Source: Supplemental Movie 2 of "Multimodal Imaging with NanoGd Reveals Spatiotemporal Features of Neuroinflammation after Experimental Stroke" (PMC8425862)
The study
The authors test a gadolinium-based fluorescent nanoparticle, NanoGd, as an MRI probe for phagocytic cells in mice after permanent occlusion of the middle cerebral artery, and use two-photon imaging of the living brain to learn what lies behind the MRI signals.

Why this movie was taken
It is one of six movies of the cortex of anaesthetised CX3CR1-eGFP/+ mice, seen through thinned skull at 50–150 µm depth, in three regions (outside the lesion, border zone, ischemic core), one and two days after occlusion. The text cites Movies 1 and 2 for the extralesional area, but the region and day are not printed and are unsure. Green: GFP in CX3CR1-expressing cells (microglia and monocyte-derived macrophages). Red: NanoGd, injected intravenously on day 1. Single merged panel; coloured arrows and arrowheads are the authors' marks. Z-stacks were taken every minute; 10 frames, presumably about 1 min apart. Field about 420 µm wide; scale bar unlabelled.

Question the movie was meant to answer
What do the CX3CR1-GFP cells look like and do over minutes, and where is NanoGd relative to them?

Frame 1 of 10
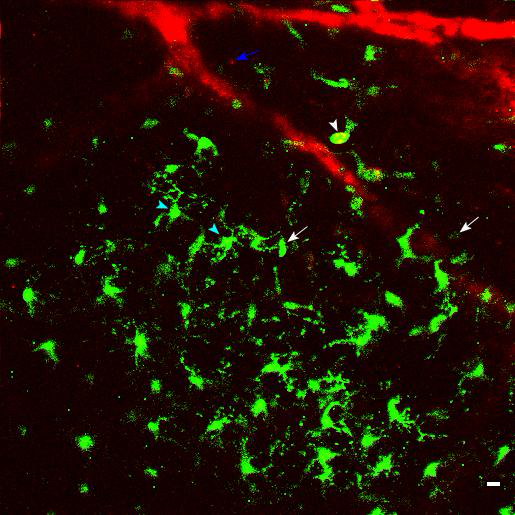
The cortex holds a resident network of microglia, each normally keeping its own territory and sweeping it with fine, constantly moving processes, while monocytes patrol the vessels. After a stroke, microglia can retract and thicken their processes and blood monocytes can enter the tissue, although in another mouse stroke model few had entered by days 1–2 (PMC5097435). Both cell types express CX3CR1-GFP, so only shape, position and movement hint at which is which. NanoGd enters by the blood, and the experiment asks whether it stays there, leaks out or is taken up by these phagocytes.

Here NanoGd fills a large vessel and its descending branch, so this stretch holds plasma carrying the probe, though one frame cannot show flow. Most parenchymal cells contain no detectable NanoGd. Many are branched microglia with irregular somata and short or patchy processes (cyan arrowheads mark two), which fits mild activation, although thin processes also drop out at this sensitivity. Others are compact or elongated with few branches, including one marked by a white arrow; these could be monocyte-derived cells, or microglia cut by the imaged volume. Beside the branch, one rounded cell carries both signals (white arrowhead), and a larger neighbour holds a small NanoGd patch at one end; both are probably perivascular phagocytes that have taken up probe. A tiny extravascular NanoGd spot (blue arrow) has no obvious GFP-positive host.

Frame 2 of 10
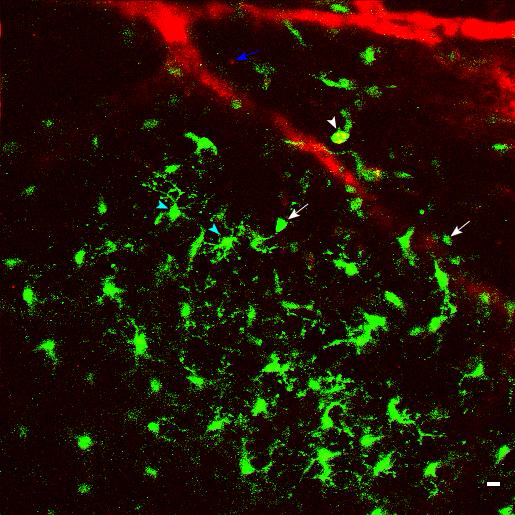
A mobile cell population now separates from the resident microglia. The compact cell at the left white arrow has moved about 19 µm, roughly one and a half body lengths, and changed from a narrow rod to a wedge with a tapered rear. If frames are a minute apart, that is leukocyte-like amoeboid crawling and far faster than microglial somata usually move. This weakens the cut-microglia reading for this cell and favours a monocyte-derived cell, though a monocyte crawling inside an unfilled capillary remains possible. It carries no detectable NanoGd, so motility here does not require probe uptake.

At the other white arrow, a faint cell beside the deep vessel becomes clearer and shifts about 7 µm, probably partly by entering the imaged volume.

The arrowhead-marked microglia keep their somata in place while the pattern of their processes changes, which fits surveillance, although signal flicker contributes. The double-positive cell stays beside the vessel and retains NanoGd, while a GFP-positive extension at its side facing away from the vessel, probably its own process, lengthens. The extravascular spot stays put.

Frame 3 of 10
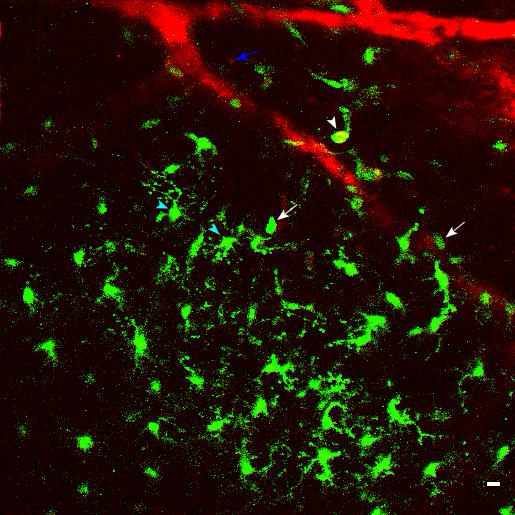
The two mobile cells keep crawling while the resident network holds its ground. The cell at the left white arrow turns through about a right angle and advances another 8 µm, less than half its previous step, as it narrows from a wedge into a compact upright oval. A short step with a change of shape and heading fits amoeboid motility, in which actin-driven protrusions compete and the rear retracts behind the winner. A faint patch in the NanoGd channel lies where the cell was a frame ago. It could be a dim capillary or a weak signal from the cell itself recorded out of step, and a capillary would have to stay put.

The cell at the right white arrow shifts about 6–7 µm toward the deep vessel and elongates. Nearby somata barely move, so this is real displacement rather than tissue drift; its weaker GFP probably means it is also changing depth. Neither cell shows clear NanoGd uptake.

The microglion beside that vessel keeps its soma in place but appears to reshape its processes, consistent with surveillance. The double-positive cell stays put and its extension reaches a little further from the vessel. The extravascular NanoGd spot is also stationary, and nothing suggests new uptake or transfer.

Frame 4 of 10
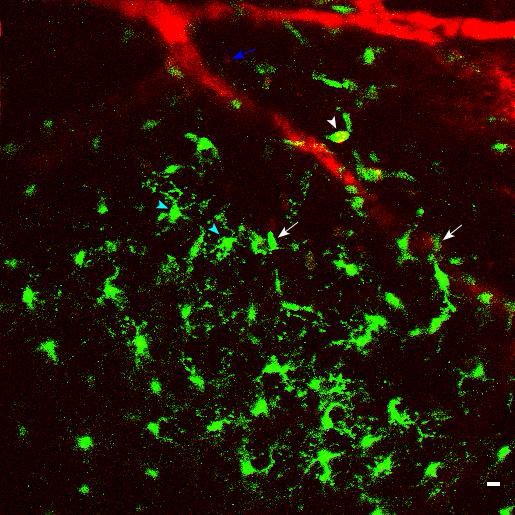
The left arrow-marked cell doubles back. It turns through another right angle and covers about 13 µm, after 8 µm in the last interval, so it runs opposite to its first step and ends within 10 µm of where it began, slimmed into a narrow rod alongside a branched microglion. Such a tight turn fits local search by an amoeboid cell, and its stretched shape fits faster advance or squeezing through a confined path. The faint NanoGd-channel patch has moved too: it now fills the place and outline the cell left a frame ago, and the earlier place has dimmed. It is therefore probably the cell's own weak signal recorded out of step, rather than a capillary, and it is no brighter than expected for a strongly GFP-positive cell. Contact with the microglion can't be told from overlap in depth.

The right arrow-marked cell shifts only about 3 µm and becomes diffuse near the tip of the elongated cell beside the vessel, probably changing depth.

The double-positive cell keeps its NanoGd. It puts out a short taper on the side opposite its extension, suggesting local protrusion without migration. The fine process that linked its double-positive neighbour to the vessel loses its middle, through retraction or a change in depth. The NanoGd spot at the blue arrow seems to shift 3–4 µm and is dimmer than at first. If this persists, it could be cargo in a mobile GFP-negative cell rather than a fixed deposit. Resident microglial somata again hold position.

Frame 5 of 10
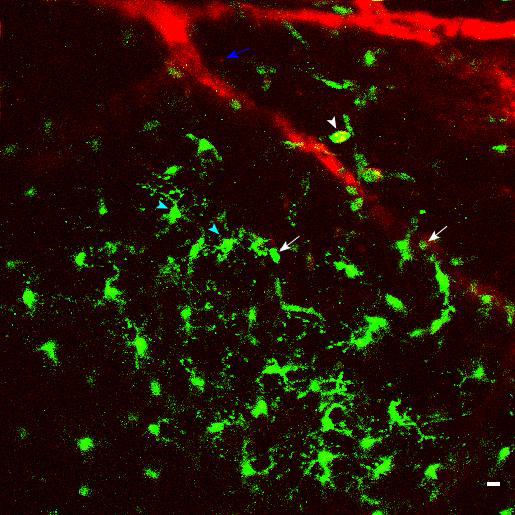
Both arrow-marked cells appear to keep crawling. The left one advances about 11 µm on nearly the same heading, a little less than its previous 13 µm, while shortening from a rod to a compact oval, so its rear has probably caught up with its front. It now sits at the far edge of the branched microglion; if they touched, the encounter did not stop it. The faint NanoGd-channel patch again follows one frame behind it.

The right cell moves about 11 µm toward the branched cell beside the deep vessel, its largest step so far, and becomes a small rounded body over that dim vessel. Replacement by another faint cell is possible at this interval. It could be on the wall, inside the lumen or at another depth, so its overlap with NanoGd is not evidence of uptake.

The double-positive cell pulls in its tapered end without migrating and keeps its NanoGd, and the extension on its other side begins to shorten. Its larger perivascular neighbour still shows the focal NanoGd it has carried from the start, so it too may be a phagocyte holding probe.

The faint NanoGd spot shifts another 4–5 µm, toward the vessel branch, strengthening the case for cargo in a mobile GFP-negative cell. Microglial somata stay put.

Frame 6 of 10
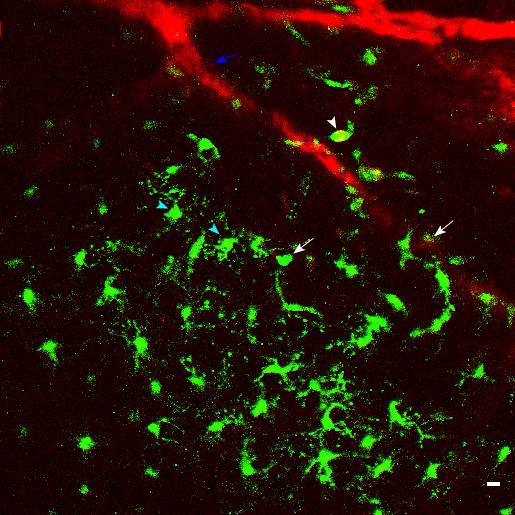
The left arrow-marked cell has crawled clear of the branched microglion, so any contact was brief. It advances about 9 µm, turns by about 50° and changes from a narrow oval to a broad, two-lobed body. This looks like competing protrusions at the front, as amoeboid cells often make while choosing a direction, though leaving a tight path could also let it widen. It now lies near a bent GFP-positive cell whose thin process appears more continuous. It still shows no clear NanoGd.

The right cell steps back about 8 µm along or over the deep vessel, away from the branched cell, and turns diffuse, so it is probably changing depth.

The double-positive cell keeps its soma and NanoGd in place while the extension it has carried since the start, probably one of its own processes, withdraws toward it. GFP-positive patches also become more distinct over the vessel branch nearby; they could be cells on the wall, in the lumen or at another depth. The NanoGd spot, now barely resolvable, is tracked to the edge of the vessel branch, roughly 10 µm on. That favours a mobile carrier, but not entry into the vessel. Microglial somata remain anchored while their processes reshape.

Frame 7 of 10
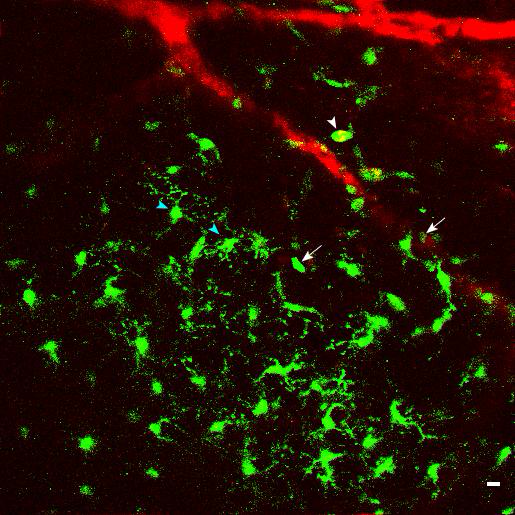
The left arrow-marked cell resolves its two-lobed front into one direction. It advances about 12 µm and narrows into a compact oblique rod, passing the tip of the bent cell's process without visibly stopping. The faint NanoGd-channel patch behind it has the broad outline its body had a frame ago. Because such patches have followed the cell since frame 3, each fading as the next appears, they fit the cell's own weak signal recorded out of step better than plasma in a narrow capillary, which should mark the whole route. The mixed GFP and NanoGd patch ahead has stayed in place since the start and is a separate structure. Whether the cell is in a vessel or in tissue stays open, and it shows no clear NanoGd.

The right cell is a faint patch about 5 µm back toward the branched cell beside the deep vessel, so its last step away looks like a brief backstep, though weak GFP makes its position uncertain. A second faint patch now lies across the dim vessel from it, so the two could be confused.

The double-positive cell keeps its NanoGd, while its extension shrinks to a remnant. The mobile NanoGd spot can no longer be distinguished, and its arrow is gone; it may have changed depth or merged with vessel signal, so its fate is unknown. Microglial somata stay anchored.

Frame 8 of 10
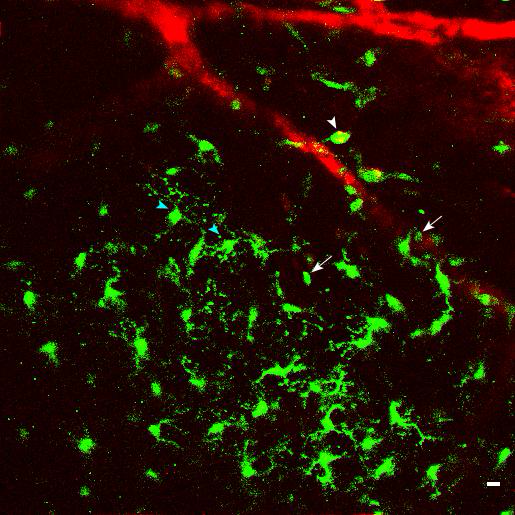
The left arrow-marked cell keeps crawling at full pace, about 13 µm compared with 12 µm before, leaving the bent cell's process behind without stopping. Its profile shrinks from an oblique rod to a slim oval with about 40% less area, either because it is squeezing through a tighter path or because part of it has left the imaged depth. The faint NanoGd-channel patch has again moved up to where its body sat a frame ago, so it still gives no evidence for a capillary.

The right cell shifts another 3 µm or so toward the branched cell, resuming its earlier overall direction, though its GFP remains weak. The second faint patch stays on the other side of the dim vessel.

The double-positive cell keeps its NanoGd and switches its active side: the extension pointing away from the vessel is gone, and a fine taper now points toward the vessel. Its edge is active while its soma stays put, as expected of a phagocyte probing locally. Nearby, an anchored microglion shows a short process that was indistinct a frame ago, probably surveillance, although depth could contribute.

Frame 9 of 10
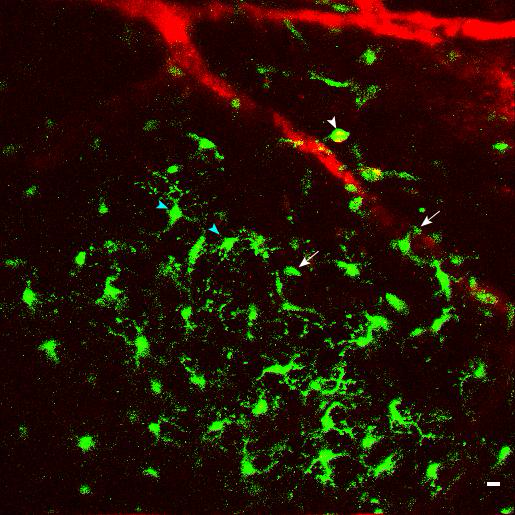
The left arrow-marked cell appears to turn back. It covers about 13 µm, the same pace as before, but towards the tip of the bent cell's process, which it had just left behind. It changes from a slim upright oval to a broader oblique one, as expected if an amoeboid cell formed a new front on another side. Replacement by a different cell is possible at this frame interval. In other work, patrolling monocytes follow winding paths inside vessels at comparable speeds (PMC8485030), while tissue phagocytes also reverse, so the turn doesn't settle its location. The patch in the NanoGd channel one frame behind it is barely above background.

The right cell shifts about 5 µm, partly tissue drift, and now merges with the tip of the branched cell beside the vessel. Contact, depth overlap or a process of that cell would look alike. Further along the deep vessel, a small GFP-positive body becomes clear, probably a cell coming into the imaged depth or arriving along the vessel.

The double-positive cell becomes rounder, keeps its NanoGd and still sends its fine taper toward the vessel. Microglial somata stay anchored, and the bent cell's process looks more continuous, through extension or a change in depth.

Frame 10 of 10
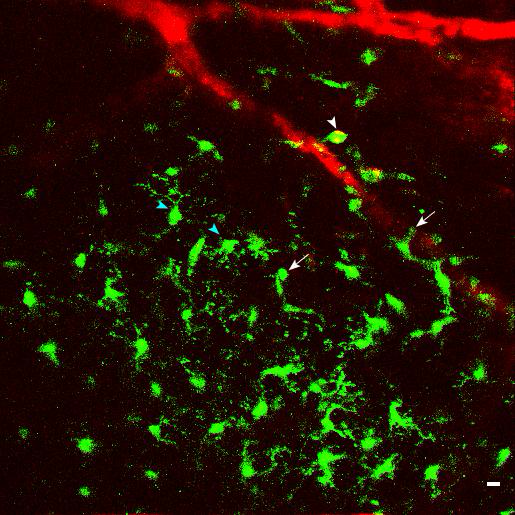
The left arrow-marked cell continues its reversal, supporting the turn inferred a frame ago. It moves about 8 µm, slower than the previous 13 µm, and rounds from an oblique oval into a compact body against the tip of the bent cell's process. This could be a pause, contact between the two cells or overlap in depth, and the movie ends before we can tell. A weak NanoGd-channel patch again lies where it was a frame ago, so it follows the cell even through the reversal. The cell shows no clear NanoGd, and whether it lies in a vessel or in tissue remains open.

At the right arrow, the faint GFP now looks continuous with the branched cell's soma. It could be that cell's process, so the mobile cell's fate is uncertain. The GFP-positive body further along the deep vessel is still there.

The double-positive cell's taper toward the vessel becomes more obvious while it still holds NanoGd. Microglial somata share only slight tissue drift. Over these frames, probe retention and fast crawling appear in different cells.

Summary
In the cortex of a stroke-injured brain, resident microglia survey from fixed positions while patrolling or recruited phagocytes move, and only cells that meet and engulf blood-borne NanoGd should become labelled. Over about 9 min (frames 1–10, if frames are 1 min apart), microglial somata stayed anchored, most ending within about 2 µm of their starting place after drift, while their processes changed, partly through signal flicker. NanoGd filled the large vessel and its branch throughout.

One compact cell crawled roughly 8–19 µm per min, averaging about 12, and alternated between rods, wedges and ovals. It ran one way for a minute, made a tight U-turn by 3 min, passed the level of its start between 3 and 4 min, continued to 7 min, then reversed again, ending about 22 µm from its origin after roughly 105 µm of travel. A fainter cell, if it is one cell throughout, drifted about 35 µm toward a branched cell beside the deep vessel, with one backstep. A rounded perivascular cell kept NanoGd throughout. Its extension away from the vessel lengthened to frame 3 and was gone by frame 8, while a fine taper toward the vessel became established.

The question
Partly. GFP-positive cells include branched, mildly activated-looking microglia with fixed somata (all frames) and compact, fast amoeboid cells (frames 1–10), probably monocyte-derived, although GFP cannot prove identity. NanoGd lies mainly in vessels. One perivascular cell carries both signals in every frame, and a neighbour holds a smaller patch from frame 1 on. Most parenchymal cells show no clear NanoGd. The fast cell is followed by a faint NanoGd-channel patch that has its outline from the frame before. This is probably its own weak signal recorded out of step and no stronger than in stationary GFP-bright cells, so it shows neither uptake nor a capillary. A tiny GFP-negative spot moves in frames 4–6 and is lost by frame 7. I saw no uptake event, and the movie does not establish whether the crawling cells are inside vessels. In a companion movie of apparently the same field (Movie 1), a GFP-positive cell moves along this vessel branch at about 6 µm per min, so vessel-associated crawling does occur here. One region cannot show how the lesion changes these behaviours.

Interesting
1. The fast cell doubled back twice (frames 2–4 and 8–9). This could be local search. Its speed resembles patrolling monocytes in other vascular beds, at about 9–17 µm per min in healthy microvessels (PMC8485030). Movement is well supported; identity and location are not, and a switch between cells is possible. In another stroke model few monocytes had entered the brain by days 1–2 (PMC5097435), which makes a patrolling cell worth testing. Test with a capillary wall label, CCR2 reporter or Ly6C labelling, and faster stacks with both channels recorded together.

2. The NanoGd spot moved about 17 µm toward the vessel branch without visible GFP, dimming as it went. It may be cargo in a GFP-negative phagocyte, such as a neutrophil. Confidence is low, because its last step is barely resolvable. Test with Ly6G labelling in vivo.

3. Several GFP-positive cells sit along the vessel branch, yet only one or two clearly hold NanoGd. Perivascular macrophages are known to take up dextran injected into the blood (PMC7154594) and may take up NanoGd selectively, or access may differ locally. The unequal labelling is fairly secure, its cause is not. Test with CD206 and P2RY12 staining, lysosomal markers, and imaging from the moment of injection.

